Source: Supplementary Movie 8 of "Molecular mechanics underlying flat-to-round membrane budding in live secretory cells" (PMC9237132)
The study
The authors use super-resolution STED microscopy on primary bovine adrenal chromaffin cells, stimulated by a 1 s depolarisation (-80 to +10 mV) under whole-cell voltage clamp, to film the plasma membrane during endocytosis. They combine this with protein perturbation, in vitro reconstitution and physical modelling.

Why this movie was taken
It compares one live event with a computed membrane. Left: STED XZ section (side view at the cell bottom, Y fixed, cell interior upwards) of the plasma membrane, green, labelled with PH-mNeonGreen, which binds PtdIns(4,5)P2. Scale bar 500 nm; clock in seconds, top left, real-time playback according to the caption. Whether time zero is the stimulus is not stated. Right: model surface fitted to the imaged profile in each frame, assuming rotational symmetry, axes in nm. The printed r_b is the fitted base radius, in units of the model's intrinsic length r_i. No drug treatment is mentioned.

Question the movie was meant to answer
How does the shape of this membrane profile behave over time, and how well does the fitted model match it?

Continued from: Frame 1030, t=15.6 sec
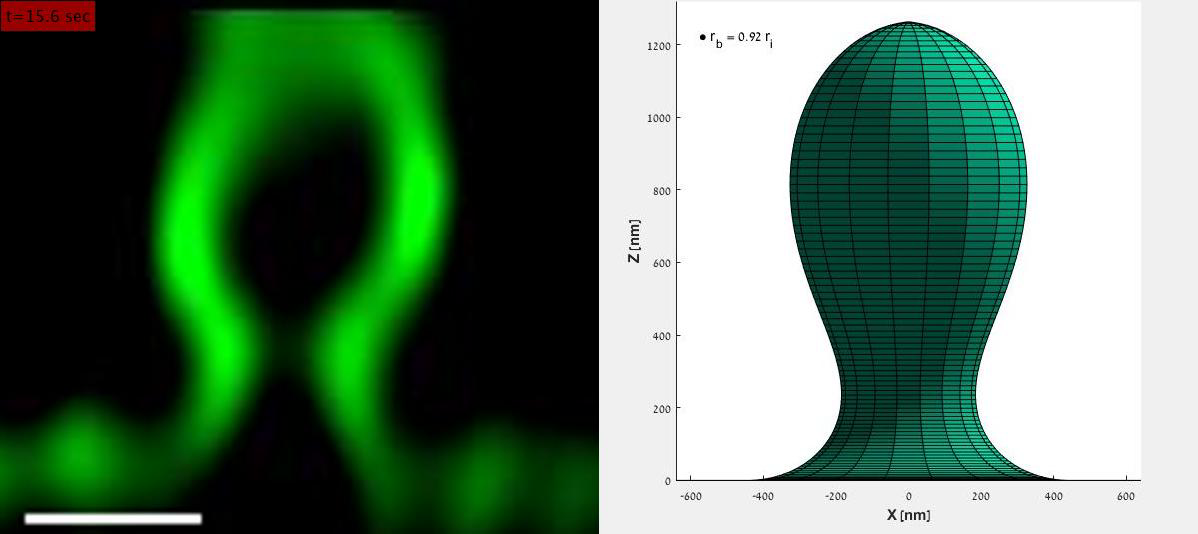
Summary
The chromaffin cell reshapes its basal plasma membrane from an open invagination into an Ω. A bilayer barely stretches, so the growing surface probably draws in surrounding membrane, under forces that overcome tension and bending stiffness. In other work on these cells, actin and dynamin pull at the centre and dynamin constricts the base and pore (PMC10761761); neither is labelled here.

At 0.02 s the PH-mNeonGreen-labelled membrane is already a Λ about 600 nm deep. It deepens in steps, becoming a dome by 2.8 s and a column near 960-1,000 nm by 3.6 s, with a faint spike at its tip. After a stall it advances again from 5.1 s while its head swells, giving an open Ω by 6.7 s with a waist near 200-220 nm half-width. The imaged neck, about 390 nm between flank centres, narrows to 360 nm near 9.7 s, partly reopens, then tightens to about 340-355 nm from 11.5 s and stays there. From 12.9 s the fitted head expands from about 250 to 325 nm half-width above this neck. The Ω therefore arises first by head expansion, then by a modest neck constriction that holds while the head grows. Neither closure nor scission is seen.

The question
The movie answers both parts partly. The Λ-to-Ω transition is clear, from 0.02 s through 3.7 and 6.7 s to 15.6 s. The base trend is noisier: r_b rises from 1.8 to about 2.5 r_i (peaks near 3), then falls, with reversals, to 0.9, while the drawn foot narrows to about 430 nm. The imaged mouth does not narrow in the same way; the visible constriction lies higher, about 370 nm above flat membrane.

The model follows this sequence well, but it rounds pointed tips and averages unequal flanks (3.7, 12.6 s). Between 6.7 and 15.3 s its waist is about 30-45 nm wider than the imaged one. At 15.6 s the two nearly agree, about 355 nm imaged against 370 nm fitted, although the fit places the waist lower. Fitted heights scatter by tens of nanometres between neighbouring frames, and the hazy or cropped tip limits height comparisons after 6.7 s. Because the model is fitted to each frame, agreement shows the shapes are mechanically plausible, without identifying the forces.

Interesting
The flat membrane beside the foot dims gradually from the start, by about 40% on one side and 10% on the other, while the Ω flanks look bright. The flanks saturate the display, so a fall there could be hidden. PtdIns(4,5)P2 may be lost or redistributed locally, but bleaching, membrane orientation or drift could explain it. Confidence is low. A ratio against a lipid-independent membrane marker would test this.

The neck narrows, partly reopens, then narrows again and holds. Constriction may compete with tension, although section drift could mimic this. Confidence is low to moderate. Imaging dynamin, clathrin and actin with the membrane in 3D, then acutely inhibiting each, would separate these explanations; clathrin also sits at the base and pore of other Ω-profiles (PMC11166961).

The head reaches about 650-675 nm across, far wider than typical clathrin-coated pits (roughly 100-200 nm) but within the 200-1,500 nm reported for preformed Ω-profiles in these cells (PMC11166961). It remains Ω-shaped for about 9 s. Many Λ- and Ω-profiles do not proceed to closure after one stimulus (PMC10761761), so it may be an intermediate held before scission. The large size is fairly certain; its fate is unknown. Longer recordings with an extracellular dye and acid quenching would show whether it closes.

